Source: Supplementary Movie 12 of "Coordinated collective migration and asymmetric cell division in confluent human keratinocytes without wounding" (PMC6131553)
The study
The authors grow HaCaT cells, a line derived from human epidermis, as confluent sheets without a wound edge. They remove serum for days, add it back, and use live imaging to study cell movement and cell division and how the two relate.

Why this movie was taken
It is part of the work on where the nucleus sits inside the cell. Cells stably express mCherry-Histone H2B (red, marks nuclei and chromatin); DIC (gray) shows the cell boundaries. It is a single narrow strip of the sheet, 543 by 102 pixels, with a printed clock running from 0 to 150 min. For this type of analysis the paper describes cells starved, then given serum for 25-30 h; that this exact movie used the same timing is likely but not stated, and the clock's zero is not defined. No drug is mentioned for this movie. The scale and the direction of sheet movement are not given.

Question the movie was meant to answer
Where is the nucleus relative to the cell boundary over time, does its position change around cell division, and if so, how does that relate to the direction in which the cells move?

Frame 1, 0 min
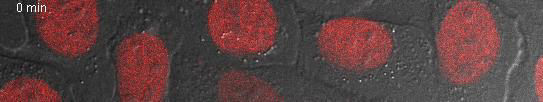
This is a confluent sheet of human keratinocytes. Each cell is joined to its neighbours by adherens junctions and desmosomes, and each holds its nucleus in place through actin, microtubules and keratin filaments coupled to the nuclear envelope. Cells in such sheets can still migrate without a free edge, usually by pushing lamellipodia beneath their neighbours. In other migrating cells, actin flow or microtubule motors often shift the nucleus rearward, so its offset can report polarity. Serum after starvation restarts both growth signalling and motility, and division interrupts polarity because the cell rounds up and its nuclear envelope breaks down. The experiment asks whether the nucleus takes a new position around division, and whether that position matches the direction of travel.

At the start every nucleus in view is in interphase: H2B fills smooth ovals, with no condensed chromosomes and no rounded cell. Small H2B-poor patches are probably nucleoli. The cells are spread flat and broad, with granules, probably vesicles or lipid droplets, clustered near the nuclei. Some nuclei already look off-centre; the horizontally elongated one lies close to one border, with granular cytoplasm on its other side. The bright, curved ridge beside the rightmost complete nucleus may be a raised junction or an overlapping lamella. One frame cannot show migration direction or which cell will divide.

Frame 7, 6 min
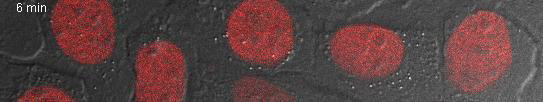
The sheet is probably migrating collectively. Over six minutes every cell travels the same way, along the strip toward the bright ridge and slightly obliquely, with its boundaries and perinuclear granules carried along. The displacement is about a quarter of a nuclear width or less, and it builds up steadily. Stage drift could add a common shift, but it cannot explain why nuclei farther from the ridge advance more than the two nearest it. Some relative movement between cells or nuclei is therefore real, as expected if joined cells pull on one another while each crawls at its own pace.

If this travel is migration, the horizontally elongated nucleus sits toward the rear of its cell, with much of the granular cytoplasm ahead of it. The ridge also advances slightly more than the nucleus behind it, which would fit an extending lamella with a lagging nucleus, but the difference is small. H2B shows no chromosome condensation, so this off-centre position exists in interphase and gives a baseline for comparison with division.

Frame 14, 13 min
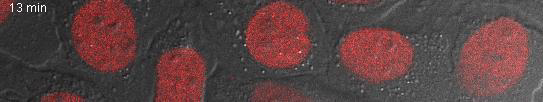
The sheet keeps flowing past the ridge's former position, but its cells are not moving as a rigid block. The horizontally elongated nucleus advances only about half as far as the nuclei behind it, so the gap to its follower narrows while the gap to the nucleus ahead widens. I would correct the earlier grouping of two slow nuclei: here the one beside the ridge clearly outpaces the horizontal one. Uneven crawling or resistance at the junctions could slow that cell. Its faint front border advances roughly as far as its nucleus, so the nucleus stays at the rear instead of slipping farther back.

Nuclear shape also responds. The nucleus beside the ridge leans and tapers obliquely toward the direction of travel, probably under cytoskeletal tension. The round nucleus develops a notch on its leading side in the last minute or two; cytoskeletal pressure is possible. Centrosome-linked envelope folding before mitosis is another possibility, but H2B shows no convincing condensation yet.

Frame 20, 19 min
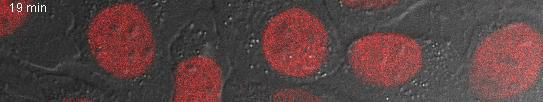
The sheet keeps migrating at a similar pace, again unevenly: the horizontally elongated nucleus advances a little over half as far as the three behind it. The round nucleus outruns its own cell's front border as well: the gap between them narrows from roughly a fifth to an eighth of the nuclear width, so this nucleus is moving forward inside its cell. The border itself also advances, and now lies almost against the slow nucleus. The slow cell may therefore be holding that border back while the round nucleus keeps coming. The slow cell's nucleus remains at the rear, with its granules ahead. Most likely the follower is compressing or overlapping the slow cell's trailing part; DIC cannot separate these.

The round nucleus loses its notch within about three minutes and becomes smooth again. This favours a brief, reversible indentation, probably by cytoskeletal force, and weakens my premitotic suggestion, although rotation of the fold out of focus is possible.

Beside the vertically elongated nucleus, a curved border around the perinuclear granules becomes clearer. The cell edge may be thickening there, but its H2B remains uncondensed. All visible nuclei are still in interphase, so rearward placement here does not require division.

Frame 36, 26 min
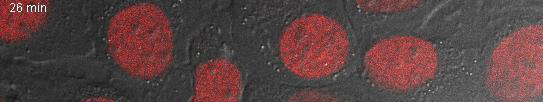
The sheet keeps migrating without a break, and its flow becomes more even. Over the whole interval the horizontally elongated nucleus still covers only about four-fifths of its follower's distance, but in the last three minutes the two keep pace. The lag I attributed to resistance or weak crawling is therefore temporary, as expected if junctional pulling and pushing are redistributed between cells. Its nucleus remains rearward, though the granules ahead look sparser, from dispersal or a focus change.

The round nucleus shortens and widens slightly, and the gap to the granules trailing it grows. It keeps shifting forward within its cell: the strip of cytoplasm ahead of it, bounded by a faint front border, shrinks from about an eighth to less than a tenth of the nuclear width. Part of this may be squeezing against the slow cell ahead.

At 20 min the authors' arrows briefly mark this nucleus and the large one two behind it, probably as the cells to follow for division. Both still have H2B-poor, nucleolus-like patches, smooth outlines and no clear chromosome condensation, so neither shows motitic entry yet.

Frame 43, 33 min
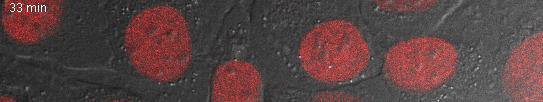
The sheet keeps migrating, and the slow cell has now rejoined the flow: its horizontally elongated nucleus covers about the same distance as the round nucleus behind it and slightly more than the others. The gap between these two stays nearly constant, so the earlier lag was transient, probably because traction and junctional load shifted between neighbours.

The round nucleus's cell now shows its border more clearly, curving beneath the nucleus and up against the rear of the horizontal one. Only a thin strip of cytoplasm separates nucleus from border ahead, while most of its granules trail. This strengthens my suggestion that its nucleus sits forward, although a very thin lamella extending under the next cell could escape DIC. Nuclear placement therefore differs between neighbours moving the same way, so an off-centre nucleus alone does not report direction here.

The round nucleus also veers slightly obliquely and flattens a little. H2B still shows nucleolus-like patches and smooth outlines, so no nucleus in view has visibly entered mitosis.

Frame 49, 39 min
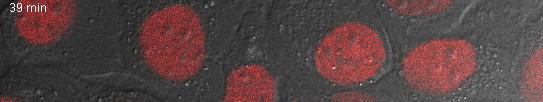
The round nucleus's cell is remodelling its front border. From about 35 min, a smooth, raised crescent takes shape around the leading side of its nucleus, and by 39 min it is a sharp rim separated from the nucleus by only a narrow band of cytoplasm. This makes the forward position of that nucleus much more convincing. The rim probably marks a steeper, thicker cell edge, from cortical tension, a folding lamella or the start of mitotic rounding. H2B is slightly mottled but shows no clear chromosome threads, and the nucleus keeps its size, so mitotic entry remains only a possibility; a focus change could also sharpen the rim.

The sheet keeps migrating, but the horizontally elongated nucleus now outpaces its follower by roughly a fifth, reopening the gap between them as it tilts and becomes egg-shaped. Its earlier lag has thus reversed, perhaps through renewed traction or release of junctional load. The three nuclei farther behind advance almost together.

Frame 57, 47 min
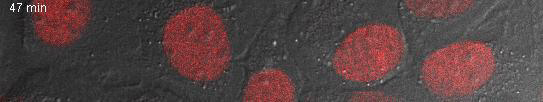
The round nucleus closes almost all the remaining distance to its cell's front border. Its leading edge advances further than the rim does, and by 46-47 min little visible cytoplasm separates the two. The nucleus therefore keeps moving forward within its cell while the cell travels, perhaps pushed by actomyosin contraction behind it or pulled through cytoskeletal links. The neighbour ahead no longer lags, so squeezing against it cannot be the whole cause. The nucleus also becomes more egg-shaped and tilted, and its outline shrinks by several percent, probably as it presses against the border.

The rim's raised lower corner is sharpest at about 40-42 min and then softens, but the rim persists as a continuous arc around the leading side of the nucleus. A lasting, steep cell edge fits a nucleus filling the front of the cell, or early mitotic rounding; H2B shows no sustained condensation yet.

The sheet keeps migrating, with the lead passing between cells: the large nucleus two behind now advances about a third further than the round nucleus, which again nearly keeps pace with the horizontal one. The large cell's borders are too faint to show whether its nucleus also shifts internally.

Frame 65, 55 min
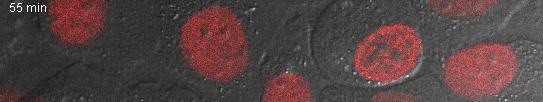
The cell with the round nucleus is now probably entering prophase. From about 54 min its H2B gathers into coarser, brighter patches separated by sharper dark gaps, and the nucleus shrinks slightly, as expected when condensin and mitotic kinases compact chromatin. Its smooth outline suggests that the nuclear envelope is still intact.

The cell's shape changes too: its rear border emerges as a continuous arc well behind the nucleus, while the front rim thickens and brightens close against it. This probably marks steeper edges as adhesions loosen and cortical tension builds before rounding.

With both borders visible, the nucleus clearly lies near the leading side, with most cytoplasm behind. Both borders and the nucleus advance at about the same pace, so the forward position is held rather than increased. It was established before visible condensation.

The sheet keeps migrating, the horizontal nucleus now advancing fastest. The large arrow-marked nucleus shows no comparable condensation.

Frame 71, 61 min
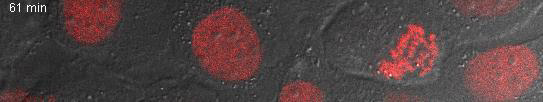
The cell with the round nucleus enters prometaphase, confirming the prophase I suspected. Its envelope probably breaks down at about 56-58 min: the smooth H2B outline becomes ragged, first on the trailing side, and a notch then opens there. By 59 min the chromatin forms a crescent, hollow toward the cell's cytoplasm-rich rear, and by 61 min it has become distinct chromosome threads and clumps. The hollow may be where a centrosome sits. In other somatic cells microtubules and dynein tear the envelope and its lamina open [PMC7028370, PMC5974750]; neither centrosomes nor microtubules are labelled here.

The chromosomes remain near the front border, so breakdown has not recentred them. Their leading edge stalls until about 58 min, then advances again as the sheet keeps migrating.

The bright front rim fades as the envelope goes, and a narrow band opens ahead of the chromosomes. The rim therefore probably reflected the nucleus pressing on the border as much as rounding: the cell is still elongated, its rear border well behind. The large arrow-marked nucleus remains in interphase.

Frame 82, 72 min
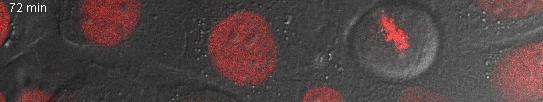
The dividing cell rounds up and brings its chromosomes to its centre along the direction of travel. From 61 to 70 min its rear border advances while its front border pulls back slightly, probably as adhesions are released and cortical actomyosin tension and osmotic pressure rise. By 72 min DIC shows a nearly circular, steep-edged cell. The chromosomes shift rearward even as neighbouring nuclei keep moving forward, and most of their front offset is gone by 68 min. Recentring therefore combines border remodelling with real chromosome movement, probably driven by spindle and dynein forces on astral microtubules.

H2B compacts from tangled threads into a narrow bar by 70-72 min, a metaphase-like plate seen edge-on. A clump left on the rear side at 63-65 min joins the main mass, as in congression. The bar's tilt also reverses, suggesting spindle rotation, though reassembly of irregular chromatin could contribute.

The horizontal nucleus outruns the rounded cell, widening their separation. No segregation is visible.

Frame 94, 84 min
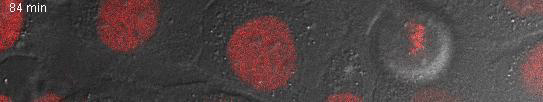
The rounded cell stays in metaphase and probably turns its spindle to point along the direction of travel. H2B remains a single bar, so the sister chromatids have not separated; the spindle checkpoint may still be waiting for attachments. The plate lies most obliquely at about 74 min, then swings round until it stands almost perpendicular to the travel axis at 82-84 min. The unlabelled spindle should lie at right angles to the plate, so this supports the rotation I suspected. Cortical dynein pulling on astral microtubules is the likely drive. The plate's H2B signal also falls steadily, to about a third by 84 min, while neighbouring nuclei keep theirs. Rounding therefore probably lifts the plate out of the focal plane, and part of the apparent swing could come from seeing only a slice of it.

The cell is still carried with the sheet: its front border and plate stall until about 76 min, then advance slightly faster than the large nucleus behind. The plate stays near the middle along the travel axis, so the recentring holds. The rear border catches up further, and the cell becomes slightly smaller in outline, as continued rounding would predict. The large arrow-marked nucleus remains in interphase.

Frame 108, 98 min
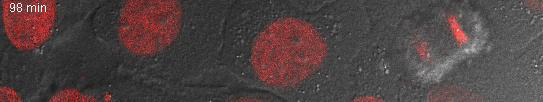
The dividing cell goes through anaphase and begins cytokinesis. H2B remains one metaphase mass until about 92 min, though the plate has again tilted away from perpendicular. It is faint and diffuse at 93 min, and by 94 min a separate front bar is visible, so segregation starts at about 93-94 min. By 98 min two masses are clear, one near the front and one toward the rear, as expected once the APC/C triggers cohesin cleavage and the spindle pulls the sisters apart. The front set is a sharp, bright bar and the rear set is dimmer, so the two probably lie at different heights.

The separation axis lies broadly along the direction of travel but about 30° oblique, which qualifies the near-alignment I reported at 84 min. The sisters leave the cell centre in opposite directions, so only one moves frontward.

The round cell elongates along this axis after 93 min: its front advances while its rear nearly stalls. At 98 min one flank indents between the chromatin masses, probably an actomyosin furrow, and the front edge becomes irregular, suggesting blebbing. The sheet keeps migrating; the large arrow-marked nucleus remains in interphase.

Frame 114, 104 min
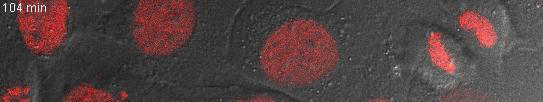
The dividing cell nearly completes cytokinesis and enters telophase. Its one-sided furrow deepens rapidly at 99-101 min, and by 103-104 min a continuous dark cleft separates two lobes, consistent with a contracting actomyosin ring. A thin intercellular bridge probably persists, so I would not call this abscission. The ragged, probably blebbing edges become smoother as the cleft forms.

The rear chromatin brightens to match the front by 101 min, supporting the height difference I suggested. Both masses remain compact but thicken, and the front one becomes kidney-shaped, from early decondensation or turning. After 101 min the masses hold a constant spacing. Both lie near the cleft, making chromatin frontward in the rear daughter and apparently rearward in the front one. Both outpace the large interphase nucleus behind, so the sisters travel forward together.

A second cell enters mitosis at the trailing corner of the strip. Its H2B coarsens at about 100-101 min as a steep ridge forms ahead. At 101-103 min the nucleus almost touches that ridge, and by 104 min it has broken into bright clumps. Its nucleus was therefore at the front border on entry, as in the first cell.

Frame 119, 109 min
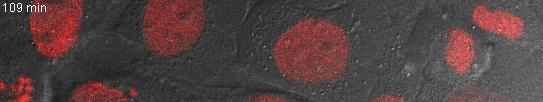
The daughters move through telophase and probably begin to respread while still travelling. Their H2B loses its compact-bar form: the rear mass swells into a smooth oval, mainly by widening, between 106 and 109 min, while the front one broadens less. This fits chromosome decondensation and envelope reformation after Cdk1 inactivation, though turning could also change the outlines. The front mass rotates from steeply oblique towards the travel direction. The bright, steep DIC relief of both cells fades as they probably flatten and re-adhere.

Both chromatin masses advance about one and a half times as far as the large interphase nucleus behind, at constant spacing. In the rear daughter, chromatin stays nearer the front rim, with a narrowing gap and more cytoplasm behind. The front daughter's border is too faint to confirm the rearward placement I suggested. A tiny bright spot between the sisters could be a midbody or just a granule, so abscission remains unresolved.

In the second mitotic cell, chromosomes form bright separate clumps and fall behind their front ridge: the two nearly touch at 103 min, but a clear band of cytoplasm separates them by 107-109 min. As in the first cell, the chromosomes leave the front border after envelope breakdown.

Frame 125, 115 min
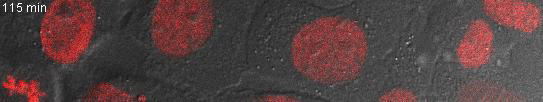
The daughters continue into late telophase or early G1, rebuilding their nuclei as they respread. The rear daughter's nucleus enlarges by roughly a quarter, probably because chromatin decondenses as import resumes through a reforming envelope. It also turns, so its long axis now leans forward, and a shallow indentation appears on its trailing side from about 113 min. The border ahead fades between 109 and 112 min, probably as the cell flattens, so forward placement can no longer be measured. The sisters slow to about the large nucleus's pace and veer obliquely together at nearly constant spacing.

The large arrow-marked nucleus is no longer a neutral yardstick, because it is probably starting to move forward inside its cell. It draws away from its cell's rear border: the gap, nearly constant until 104 min, widens by about a quarter between 109 and 115 min, and its granules begin to trail. H2B stays uncondensed.

The second mitotic cell gathers its clumps by 114-115 min into a ragged oblique band, consistent with late prometaphase alignment, although the field edge cuts part of it off. The band stays well behind the front ridge.

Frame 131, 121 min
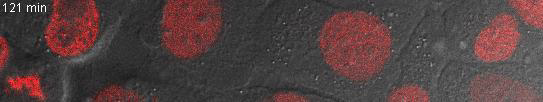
The large arrow-marked nucleus moves forward inside its cell. It advances about twice as far as either its front or rear border, so the cytoplasm ahead shrinks from about a third to a fifth of the nuclear width while the space behind grows. The granules that flanked it are left at the rear. Nuclear transport by actomyosin contraction or microtubule motors could do this. The first dividing cell's nucleus made the same shift before condensing, yet here H2B is still smooth. The nucleus even gains slightly on the daughters, which still travel more than twice as far as the interphase nucleus behind it. The hindmost nuclei advance least, so the rear of the sheet also slows.

The hindmost of these may be approaching mitosis. Its H2B becomes coarsely mottled, brightest at the rim, and a bright ridge sharpens ahead of it at 120-121 min. This resembles the first cell before prophase, with the nucleus close to a raised front edge. But dark, nucleolus-like patches remain, and the indentation on its trailing side at 121 min appears only once, so entry is uncertain.

The nearby mitotic cell keeps one irregular chromatin mass, so its sisters have not separated. The rear daughter's nucleus broadens further and leans forward, keeping its trailing indentation, consistent with continued G1 nuclear growth. The front daughter is leaving view.

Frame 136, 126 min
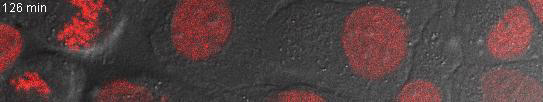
The hindmost nucleus enters mitosis, which resolves the uncertainty at 121 min: its cell passes from prophase to prometaphase. H2B coarsens into patches at 122-123 min while the trailing side becomes increasingly concave, so the earlier indentation was real. By 125-126 min the smooth outline has broken into bright, ragged clumps, suggesting envelope breakdown at about 124-125 min. This repeats the first cell's sequence, with a trailing hollow before rupture. Centrosomal microtubules pulling and tearing the envelope are a plausible cause, though they are unlabelled.

The ridge ahead is sharpest at 123 min, then softens as the nucleus breaks up. Again, this fits a nucleus pressing against a steep border, although rounding or focus could contribute. The chromosomes remain close to that border, so recentring has not visibly begun.

The neighbouring mitotic cell still holds one oblique chromatin band, without separated sisters. The large interphase nucleus keeps gaining on its own front border, which is now distinct in DIC, and most of its cell's cytoplasm and granules lie behind. Its lead over its follower, about twofold in distance, therefore partly reflects movement inside the cell.

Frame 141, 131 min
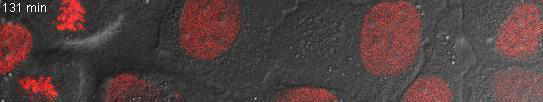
The newly mitotic cell moves its chromosomes away from its front border, repeating the recentring seen in the first division. Between 126 and 131 min the H2B mass shifts rearward and obliquely inward, while the interphase nuclei around it advance and the bright rim makes almost no forward progress. The widening cytoplasmic gap therefore reflects real chromosome movement, probably from microtubule motors assembling and positioning a spindle. The clumps narrow mainly at their leading side and turn from an oblique mass into a ragged bar across the travel axis by 130-131 min, consistent with congression toward metaphase. The field edge hides part of the cell, so full centring and plate completion cannot be judged.

The neighbouring mitotic cell keeps one oblique band, with no separated sisters, while drifting forward.

The large interphase nucleus reaches its cell's front border. It narrows along that border with only a sliver of cytoplasm ahead and a wide, granule-containing region behind, and it still advances nearly twice as far as its follower and further than its front border. Its H2B remains uncondensed, so the forward shift again comes before any visible mitotic entry.

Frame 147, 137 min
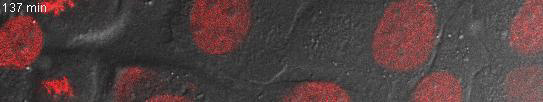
The newly mitotic cell turns its chromosomes while they keep drawing back from its front border. The H2B bar lies across the travel axis at 131 min, tilts at 134 min and is nearly aligned with travel by 135-136 min, as its rim edges slightly forward. This may be spindle rotation, probably through cortical dynein pulling on astral microtubules. However, the mass slides out of the strip sideways as it turns, so truncation could exaggerate the turn.

The neighbouring mitotic cell gathers its loose band into a smaller clump, mainly because its trailing side catches up. Congression or turning of the plate would explain this; no separated sisters are visible. Its chromatin and front rim advance by similar amounts, so the chromosomes, which drew back earlier, now hold their place.

The large interphase nucleus has stopped shifting inside its cell: it advances at about the pace of its front border, leads its follower by only about a quarter and roughly keeps pace with the rear daughter. It tilts forward along the border ahead, with almost no visible cytoplasm between. Its H2B stays uncondensed, so it now holds a forward position in interphase, as the round nucleus did before its division.

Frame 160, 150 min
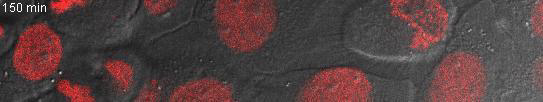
The large arrow-marked cell enters mitosis, with its nucleus pressed to the front border, as in the first division. Its nucleus is still smooth at 143 min, begins to coarsen at 146-147, is dented at the rear by 148, and by 149-150 is a ragged chromatin crescent hollow toward the cytoplasm-rich rear. The envelope therefore probably ruptures at about 148-149 min. Its cell rounds faster than the first: the side and rear borders steepen, and the rear border moves forward between 148 and 150 min, probably through cortical contraction. The chromatin's leading edge also retreats slightly, perhaps the start of recentring. The nucleus had reached the front border some fifteen minutes before its H2B visibly condensed, so in this cell too the forward shift came first.

The neighbouring mitotic cell reaches anaphase at about 142-143 min. Its chromatin tightens into a bar, then a faint second mass appears ahead and is clear by 146. The sisters separate roughly along the travel axis, and the front one thickens inside a rounded lobe, suggesting cytokinesis. In the other mitotic cell, the field edge hides any segregation.

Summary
These joined keratinocytes migrate collectively without a free edge, and dividing cells are carried along as they remodel. From 0 to 150 min the sheet flows one way, but neighbours take turns leading or lagging, probably as traction and junctional load shift between them. The round nucleus moves forward inside its cell from the start: the gap to its front border falls from over a quarter of the nuclear width at 0 min to less than a tenth by 22-26 min and almost nothing by 47-52 min. Prophase is visible at about 54 min and the envelope probably ruptures at 56-58 min. The cell then rounds up and its chromosomes recentre by about 68-72 min, through both border remodelling and chromosome movement. The metaphase plate swings until nearly perpendicular to travel (82-84 min). Sisters separate at about 93-94 min, a cleft divides the cell by 103-104 min, and both daughters rebuild nuclei by 115 min while travelling forward. Three more cells enter mitosis, at about 100-104, 121-125 and 146-149 min, each with the nucleus near the front border. The first of these three reaches anaphase at about 142-143 min.

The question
Largely answered for these cells. Some interphase nuclei sit rearward (the horizontal one, 0-26 min). Both arrow-marked nuclei instead move forward inside their cells before condensing: the round one over 0-50 min, and the large one over about 105-131 min, when it outpaces both of its cell's borders and leaves its granules behind, some 15 min before its chromatin condenses at 146 min. In all four cells seen entering mitosis, the nucleus lies close to the leading border. Chromosomes then draw back from it, clearly in the first cell (61-72 min) and the second (103-109 min), partly in the third (126-136 min), and barely in the fourth by the end. After division, the rear daughter's nucleus again lies somewhat forward (104-109 min); the front daughter's border is too faint to judge. Few cells, a narrow strip and no drug treatment leave the generality and cause open.

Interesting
1. Chromatin hollows on the cytoplasm-rich trailing side around envelope rupture (56-59, 121-126 and 148-150 min). Centrosomal microtubules may tear the envelope there, as known in other somatic cells [PMC7028370, PMC5974750]. The hollow is clear in three of the four cells, the other being cut by the field edge; its cause is a guess. Test: image centrosomes, lamin and a nuclear-import reporter, with dynein inhibition or brief nocodazole.

2. The first plate swings during metaphase, and its sisters separate about 30° off the travel direction; another cell also divides roughly along it (142-146 min). Migration or tissue tension may orient the spindle. I am moderately sure of the rotation, because the plate also rises out of focus, and two divisions cannot establish alignment. Test: label tubulin, measure many divisions against local velocity and stress, and deplete NuMA or LGN.

3. The large nucleus advances about twice as far as its own cell's borders at 115-121 min, while still in interphase. A late-G2 switch in dynein, kinesin or actomyosin forces could carry the nucleus forward. The movement is clear, but its timing in the cell cycle is inferred only from the later mitosis. Test: track nucleus and membrane labels with a G2 reporter, and inhibit dynein, LINC coupling or myosin before mitosis.

